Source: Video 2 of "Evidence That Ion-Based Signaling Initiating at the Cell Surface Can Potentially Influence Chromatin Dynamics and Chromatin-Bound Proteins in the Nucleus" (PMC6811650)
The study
The authors image living Arabidopsis thaliana seedling roots in 3D, add extracellular ATP, and test whether a stimulus at the cell surface affects pH and the motion of tagged chromosome sites in nuclei.

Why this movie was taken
It is the side view of Video 1, made to check the recording around the moment solution is added. Cells are in the root transition zone. Green: nuclear-localized, pH-sensitive SEpHluorinD-LacR (dimmer at lower pH), which binds lacO repeats at locus 16:112 on chromosome 5 (homozygous, two alleles) and marks them as dots. Red: mApple on the plasma membrane and inner nuclear membrane. One 3D stack (21 planes, 1 µm apart; green, then red) per minute for about 30 min; the horizontal axis is probably depth. ATP solution (7 µl, 100 mM) was pipetted through a hole in the coverslip about 5 mm from the root tip during the 13th red acquisition. The printed clock advances 0 to 28 s, apparently one second per one-minute time point. Scale bar 20 µm.

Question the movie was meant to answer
Do the position and appearance of the nuclei and tagged sites change during the recording, and if so when and in which direction?

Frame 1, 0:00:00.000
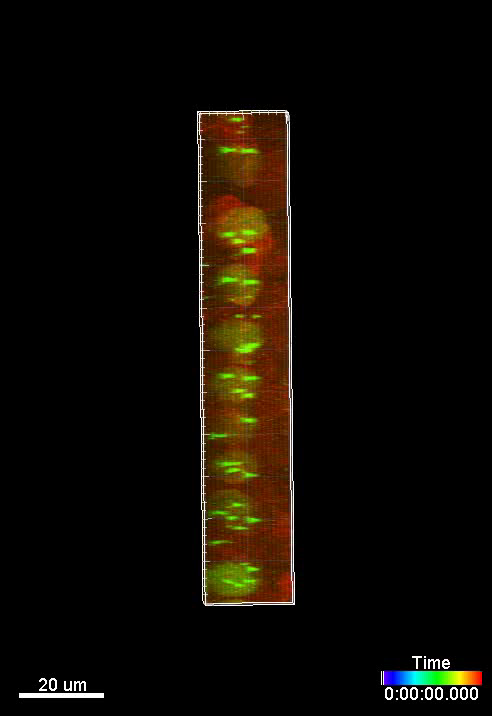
The root's transition-zone cells are at rest, about twelve minutes before ATP is added, and this stack sets the baseline. Cells here are leaving division and preparing to elongate. Each nucleus holds SEpHluorinD-LacR, partly free in the nucleoplasm as a faint haze and partly concentrated on the lacO arrays at 16:112, so the two chromosome 5 alleles stand out as bright dots. Roughly nine hazy nuclei lie along the imaged tissue at similar depths. Several appear to carry more than two dots, probably because nuclei of neighbouring cells overlap in this side view, though replicated, separated copies are possible. The dots' stretch along depth is optical blur, not chromatin shape.

In other work, extracellular ATP is sensed at the plasma membrane by the receptor kinase P2K1 (DORN1), raising cytosolic calcium and shifting ion and proton fluxes. The experiment asks whether such a surface signal reaches the nucleus, as dimmer SEpHluorinD if pH falls, or altered locus movement. mApple should outline membranes but appears mostly diffuse here. Haze brightness already differs between nuclei, which may reflect reporter level or depth as much as pH, so each nucleus is best compared with itself. A shift shared by all nuclei would suggest displacement of the root, whereas dots moving within nuclei would suggest chromatin motion.

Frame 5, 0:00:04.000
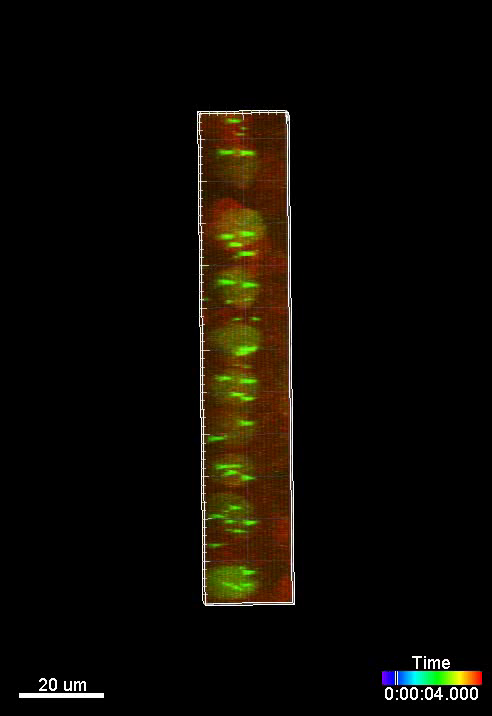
The whole file of cells is drifting slowly along the root axis, still about eight minutes before ATP, so this is not a response to it. Nuclei and their 16:112 dots move together toward the end with the brightest nucleus, by roughly half a micrometre to just under one micrometre over these four time points, a little at each step. Slight root growth or settling of the seedling on the stage would both do this, and the movie cannot yet separate them. A small shift along depth is less than one plane.

Within each nucleus the dots largely keep their spacing and pairing, so chromatin shows no clear rearrangement beyond this shared drift. Later locus motion therefore has to be judged after subtracting it.

SEpHluorinD haze is nearly steady, giving no sign of a nuclear pH change. The mApple signal fades across the tissue, probably through photobleaching, which makes nuclei stand out more without their reporter brightening.

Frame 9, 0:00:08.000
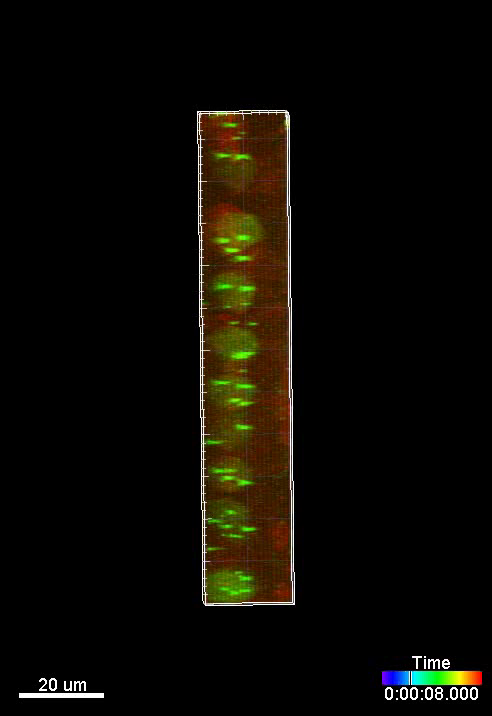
The cells keep gliding together along the root axis, and with ATP still about four minutes away this remains baseline behaviour. Nuclei and their 16:112 dots advance about 1 µm over these four minutes, in the same direction as before and a little at each step, so the drift is steady or slightly faster. In the front view of the same recording the glide runs along the cell file toward the smaller, less elongated cells, so toward the root tip. Nuclei from one end of the file to the other move by similar amounts, which favours displacement of the whole root, by growth or settling, over stretching between these cells. The file also shifts in depth by a little under one plane, more clearly than before, perhaps as the root settles or focus drifts.

Dot pairs keep their arrangement within each nucleus, to well under one plane. Dots that appear to shift against each other near the leading end lie in nuclei of two adjoining files that overlap in this view and glide at slightly different speeds, so they are no evidence of chromatin motion.

SEpHluorinD haze dims slightly, by about 4%, while mApple weakens several times faster, so bleaching or the depth shift is likelier than acidification.

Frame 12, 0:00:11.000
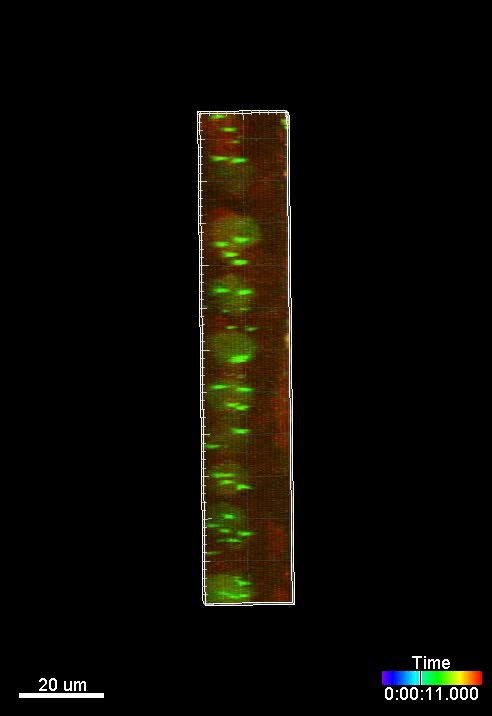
The cells are still moving as a block along the root axis, and this is the last complete stack before ATP, which arrives during the next time point. Nuclei and their 16:112 dots advance roughly 1 µm in three minutes, in the same direction and slightly faster than before, while dots from an additional nucleus enter the imaged volume at the trailing end. Similar steps along the file again point to displacement of the whole root, by growth or settling, rather than local cell elongation.

The tissue also keeps shifting in depth, by somewhat under one plane, and membrane signal becomes more visible at the opposite depth edge, as expected if the root or focus is moving.

Dot pairs keep their spacing within each nucleus, so directed chromatin movement is unsupported. SEpHluorinD haze fades modestly in several nuclei, by a few percent, as the mApple background weakens; bleaching or depth remains likelier than acidification. Any ATP effect must therefore break these existing trends.

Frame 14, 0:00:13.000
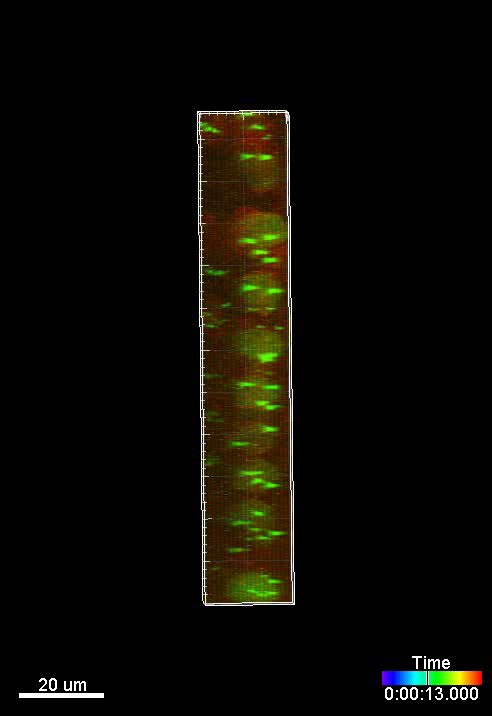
The whole file of cells jumps as a rigid block when the ATP solution goes in. In the 12 s stack the SEpHluorinD nuclei and 16:112 dots are still on their old course; by 13 s every nucleus has shifted nearly 7 µm in depth toward the opposite edge, and the axial drift has reversed, by a little under 1 µm. Dots of another cell layer enter behind them, while membrane at the far edge leaves.

The mApple pattern changes already at 12 s: its signal spreads into the far half, the edge patches go, and it brightens over the nuclei by about half. Since mApple was acquired second, during pipetting, the displacement probably fell between or within the two halves of that stack.

Equal steps along the file suggest that pipetting pushed the root or altered focus. ATP would take hours to diffuse 5 mm, so any early chemical exposure would need flow.

Dots keep their spacing within nuclei, so directed chromatin motion is not evident. SEpHluorinD haze stays within about 2% of its level before the jump, so the new depth by itself has not dimmed the reporter and no pH fall is visible yet.

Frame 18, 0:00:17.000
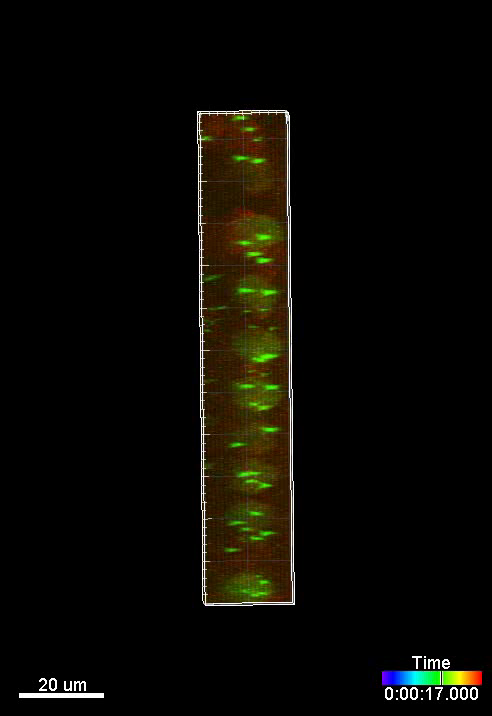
Every nucleus dims abruptly between 13 and 14 s, one to two minutes after the addition. SEpHluorinD haze drops by about a fifth in one step, against roughly 1% per minute before, and mostly stays down. The dots weaken less, perhaps because they are near saturation. mApple falls only about 8% in that step, near its usual fading, so ordinary bleaching does not explain the drop. It follows the depth jump by a whole stack, so the jump alone does not explain it either. A fall in nuclear pH would look like this. In other work extracellular ATP transiently dims SEpHluorin reporters at plasma and nuclear membranes of Arabidopsis roots, attributed to pH (PMC4603945). A change in excitation or optics remains possible without a pH-insensitive reference.

The cells meanwhile begin returning in depth, by about 0.7 µm at once and about 1.3 µm in all by 17 s. Several middle nuclei of the hazy file turn back at 15–16 s and end almost where they began, while the adjoining file returns about 1.5–2 µm. Those middle nuclei brighten again in both reporters as they turn, which points to a local depth change. Files shifting or tilting against each other is likeliest, since dot pairs within nuclei keep their spacing. The axial glide has nearly stalled.

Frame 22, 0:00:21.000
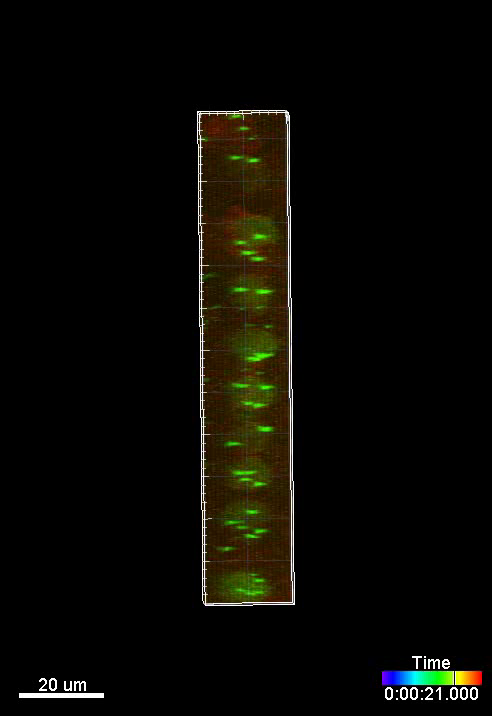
The cells continue their return in depth, about eight minutes after ATP, and their nuclei remain dim. Nuclei and their 16:112 dots move about 1 µm further toward their pre-addition depth, so much of the original jump still remains. The return runs at a steady 0.3 µm or so per minute, now similar in both cell files. This weakens a simple elastic rebound, which should slow down, and makes continued settling, root movement or focus drift at least as likely. As expected from a shared shift, dots of the neighbouring layer slide out at the depth edge and weaken.

Along the root axis the glide toward the tip has not resumed; the front view of the same recording shows nuclei moving back about half a micrometre the other way.

Dot pairs within each nucleus travel together, giving no clear sign of directed chromatin motion. SEpHluorinD haze shows no general recovery from its earlier step and changes little or fades slowly, while mApple loses about a fifth of its signal. The slow fading fits bleaching, but the lasting low level does not. A sustained fall in nuclear pH would keep the reporter dim, as would a lasting change in excitation or optics.

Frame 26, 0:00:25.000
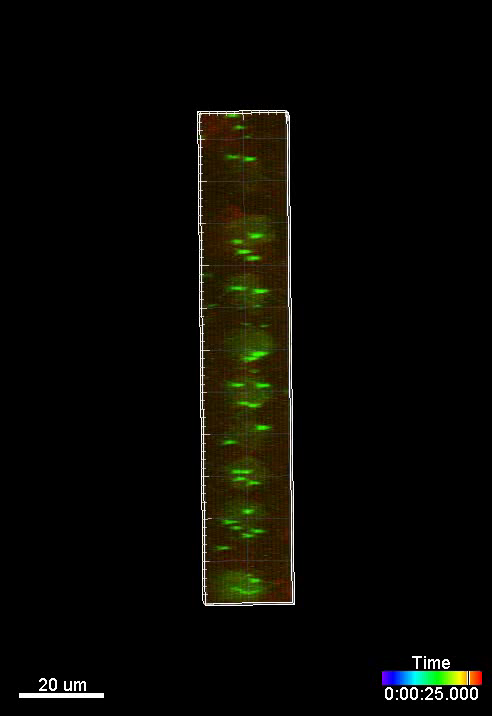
The cells keep creeping back toward their pre-addition depth, now about twelve minutes after ATP. Nuclei and their 16:112 dots shift by a little under 1 µm over these four minutes, at much the same pace as before, so roughly half of the original jump has been undone. A steady rate with no sign of levelling off still favours slow settling, root movement or focus drift over a quick elastic rebound. As expected from a shared shift, neighbouring-layer dots weaken at one depth edge, while mApple patches reappear at the other, beside the end nucleus with the tight dot cluster. This is probably the region lost at the jump coming back into view.

Along the root axis, most nuclei move only about 0.3 µm, away from that end nucleus, so the pre-addition glide has not resumed.

Dot pairs within each nucleus travel together to within a fraction of a plane, again giving no evidence of directed chromatin motion. SEpHluorinD haze fades by another few percent with no new step and no recovery from the drop just after ATP addition. A nuclear pH that fell and stayed low would fit, but so would a lasting optical change, and the slow fading itself is probably bleaching.

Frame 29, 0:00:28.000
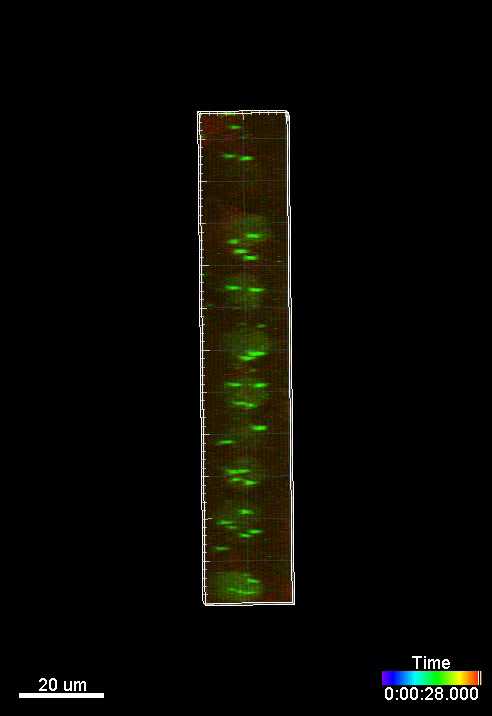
The cells continue drifting back toward their pre-addition depth as the recording ends, about fifteen minutes after ATP. Nuclei and their 16:112 dots move roughly 0.8–0.9 µm in three minutes, still without levelling off, so somewhat more than half of the jump is now undone. Neighbouring-layer dots fade further at one depth edge, while mApple patches stay visible at the other, beside the end nucleus. Slow settling, root movement or focus drift remain possible; the movie cannot separate them. Axial movement is almost nil, so the earlier glide has not resumed.

Dots within each nucleus keep their spacing to within about a plane, and SEpHluorinD haze stays low, with no new step.

Over the whole movie there are therefore two events: a shared displacement in depth at ATP addition, followed by partial return, and an abrupt, shared and lasting dimming of the nuclear reporter one to two minutes after the addition. Mechanical disturbance is the simplest explanation for the displacement, because it coincides with pipetting. The dimming fits a fall in nuclear pH in response to ATP, though without a mock addition or a pH-insensitive reference a response to the push or an optical change is not excluded. Directed chromatin motion is not seen beyond the tissue movement.

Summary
In these transition-zone cells, SEpHluorinD-LacR marks locus 16:112 as dots in hazy nuclei and dims if nuclear pH falls. In other work, extracellular ATP perceived at the plasma membrane raises cytosolic calcium and alters ion fluxes (PMC6943698, PMC6737080); neither step is visible here. The printed seconds stand for minutes. From 0 to 11 s, before ATP, the cells glided together about 3 µm along the root axis, toward the tip, and drifted slightly in depth. The mApple pattern changed in the 12 s stack, and by 13 s all nuclei had jumped nearly 7 µm in depth, bringing neighbouring-layer dots into view. Between 13 and 14 s the SEpHluorinD haze of every nucleus dropped by about a fifth and mostly stayed down. From 13 to 28 s the nuclei crept back unevenly, by about 2.3 to 5.4 µm, while the axial glide stopped and reversed slightly. The difference lies mainly between nuclei and cell files; dot pairs within a nucleus kept their spacing to within about a plane. mApple otherwise faded steadily.

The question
The movie answers this partly. Position clearly changes: nuclei and tagged sites move along the axis before ATP (0 and 8 s), jump together toward one depth side at ATP addition (12–13 s), then partly return (13, 21 and 28 s). The nearly uniform jump coincides with pipetting, so mechanical displacement or a focus change is its simplest cause. Appearance also changes: after fading about 1% per minute, the nuclear haze dims abruptly by about 12–28% in all measured nuclei between 13 and 14 s. The jump itself left the haze unchanged, and mApple fell only about 8% in that step. The dimming fits nuclear acidification, and other work reports transient, pH-attributed dimming of SEpHluorin reporters at root membranes after ATP (PMC4603945). Without a mock addition, a pH-insensitive reference or pH calibration, neither that cause nor ATP as the trigger is established. No directed motion of the tagged sites within nuclei is evident.

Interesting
1. Dimming comes one stack after the jump and lasts to the end. A few middle nuclei partly brighten again at 16 s, in both reporters and while shifting in depth. The step is certain; acidification is its plausible but unproven cause, with reduced excitation or optics as alternatives. Test with a ratiometric nuclear pH sensor, mock additions and mutants lacking P2K1.

2. Dot pairs under the same haze return unequally because they belong to nuclei in two adjoining files. Most of the hazy file's middle nuclei return about 2.3–3.5 µm, the adjoining file about 4.5–5.4 µm, and the files begin to part at 14–17 s. Root tilt, roll or layers shifting against each other could explain this. The difference is fairly certain, its cause is not. Test by segmenting nuclei in 3D with an envelope marker, with mock additions.

3. Axial gliding toward the tip stops after the addition, and nuclei slip back by about 0.6 µm. This could be interrupted growth or simply a disturbed mount. The stall is clear, but attributing it to growth is weak. Test by tracking the root tip and cell lengths in buffer, in ATP and in receptor mutants lacking P2K1.

